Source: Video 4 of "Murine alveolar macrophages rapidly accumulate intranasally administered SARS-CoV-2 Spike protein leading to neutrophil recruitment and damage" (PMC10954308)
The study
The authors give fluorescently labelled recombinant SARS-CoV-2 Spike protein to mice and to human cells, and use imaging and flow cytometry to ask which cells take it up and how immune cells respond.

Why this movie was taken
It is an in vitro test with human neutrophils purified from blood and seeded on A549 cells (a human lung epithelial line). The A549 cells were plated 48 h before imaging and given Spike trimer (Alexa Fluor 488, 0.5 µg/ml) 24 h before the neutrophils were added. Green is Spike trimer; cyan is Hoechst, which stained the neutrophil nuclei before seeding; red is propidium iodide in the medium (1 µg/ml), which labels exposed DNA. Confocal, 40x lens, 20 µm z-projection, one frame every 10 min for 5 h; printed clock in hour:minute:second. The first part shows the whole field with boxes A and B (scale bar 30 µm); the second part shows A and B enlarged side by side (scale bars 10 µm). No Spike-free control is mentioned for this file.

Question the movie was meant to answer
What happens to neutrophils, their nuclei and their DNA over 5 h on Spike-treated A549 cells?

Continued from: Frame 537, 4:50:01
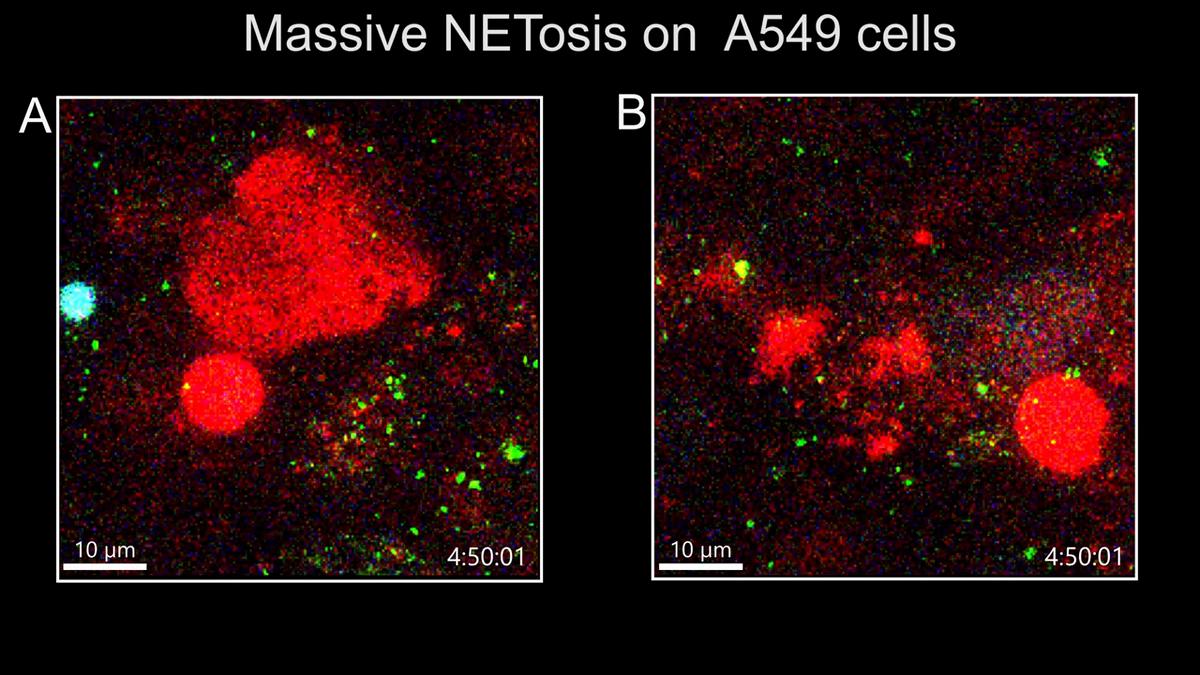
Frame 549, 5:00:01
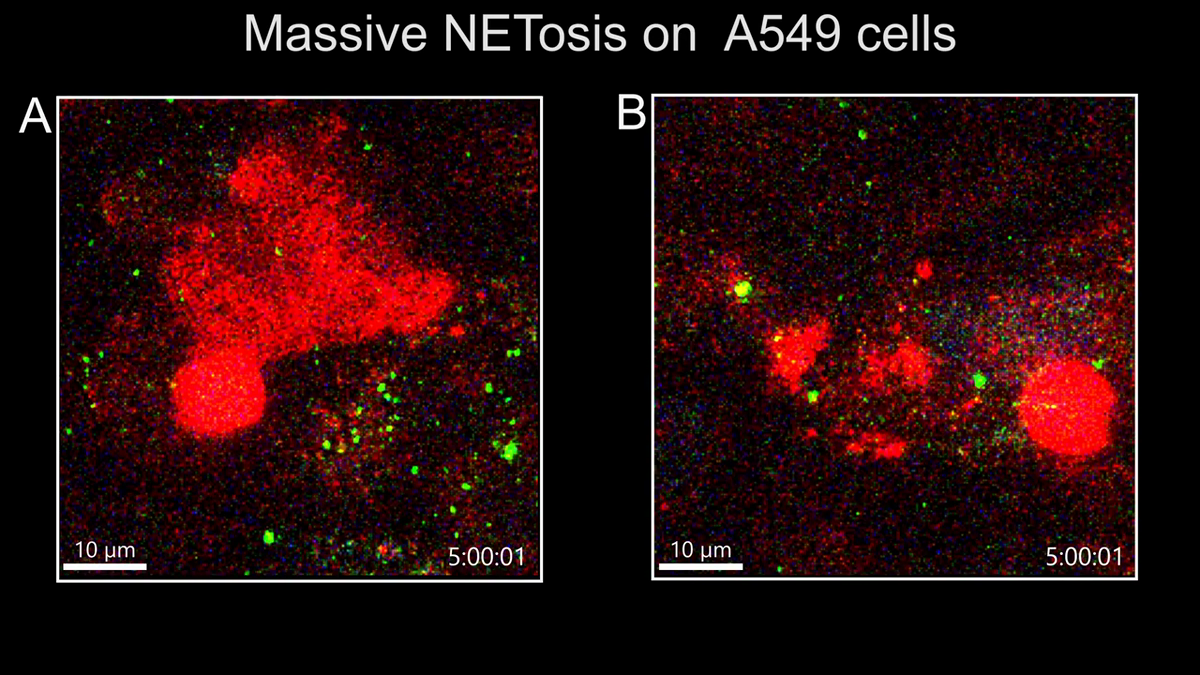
The upper ruptured neutrophil in box A keeps releasing chromatin. Its PI-positive DNA reaches about 35 by 25 µm, thins, and becomes ragged as notches separate the upper lobe from the side sheet and the pointed extension lengthens about 2-3 µm. Unconfined chromatin is probably spreading over the epithelium, held where it sticks; this strengthens NET-like release, although no strands are clearly resolved.

Its lower neighbour grows from about 10 to 11 µm and looks less round where the cloud now overlaps it. Its confinement may be starting to soften, but the overlap hides that edge and no DNA visibly escapes. The third neutrophil has moved out of the enlarged area; the whole field at this time shows its nucleus just outside, compact and PI-negative, so it outlasts the release beside it.

In box B, the lower DNA clump stretches back into a broken streak about 7 µm long, so steady recoil was too simple; loosely tethered chromatin being shifted fits better. Only two neutrophils clearly dispersed their DNA in these boxes, and without a Spike-free control the cause remains open.

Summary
Neutrophils keep their DNA compact until stimulation or injury breaks nuclear and plasma-membrane barriers. In NETosis, decondensed chromatin escapes the cell. At 0:00, about fourteen Hoechst-stained, PI-negative nuclei lay over Spike-bearing A549 cells. Over 5 h, six neutrophils became PI-positive asynchronously.

The box B cell admitted PI by 0:50. Its DNA widened to about 15 µm by 1:30, dispersed between 1:40 and 1:50, formed a mesh by 2:30, and persisted as separate clumps. In box A, the lower cell leaked by 2:30 but stayed rounded, reaching about 11 µm at 5:00. The upper cell leaked by 3:10, swelled smoothly to 10 µm by 3:50, then released a cloud about 35 by 25 µm by 5:00. Outside the boxes, two cells that leaked by 1:30 and 3:30 showed a compact core inside a dim PI halo, which filled to closed bodies of about 13-14 µm; a third, leaking by 4:00, still had a compact core inside a halo at the end. Chromatin unfolding against a confining layer that fails in some cells probably explains this. About ten nuclei in the field were still compact and PI-negative near the end, although cells entered and left.

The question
The movie partly answers the question. Neutrophils on Spike-treated A549 cells asynchronously lose membrane integrity, and some then expand and disperse their DNA. Box B from 0:40 to 2:30 and box A from 3:00 to 5:00 show this best; only box B opens into clear strands. Two of six newly PI-positive cells released DNA widely, so NET-like release is supported in these cells, but "massive" describes the size of the clouds better than their frequency. The other four may be early or arrested NETosis or other lytic death. No NET protein was stained and there is no Spike-free control, so neither NETosis nor Spike's causal role is proven.

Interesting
1. PI entry preceded most chromatin expansion, and wide release followed about 60 min later in box B and 100 min in upper box A. In PMA-stimulated human neutrophils, chromatin first fills the cell and the membrane ruptures about half an hour later (PMC6138659). Here leakage to a small dye and release of DNA may be separate steps, with lamina or cortex holding chromatin. Confidence is moderate, since early events fell between frames. Membrane, lamin and actin reporters at 1-min intervals, with PAD4 or elastase inhibitors, would test this.

2. Two neutrophils followed from an intact nucleus became Hoechst-free round bodies of about 13-14 µm, and the earlier one stayed closed for over 3 h. The bodies present at 0:00 look alike, and the one in box B stayed about 12 µm wide for 5 h. Some may therefore be neutrophils arrested before release; dead A549 cells remain possible. Confidence is low to moderate. Cell-specific membrane labels before seeding and later staining for citrullinated histone H3 would decide.

3. Box B's DNA changed from cloud to mesh to shifting clumps. Adhesion to the epithelium and fibre recoil are likely, but fragmentation is possible. Confidence is moderate for the remodelling, low for its cause. DNase, elastase staining and A549-free surfaces would test this.

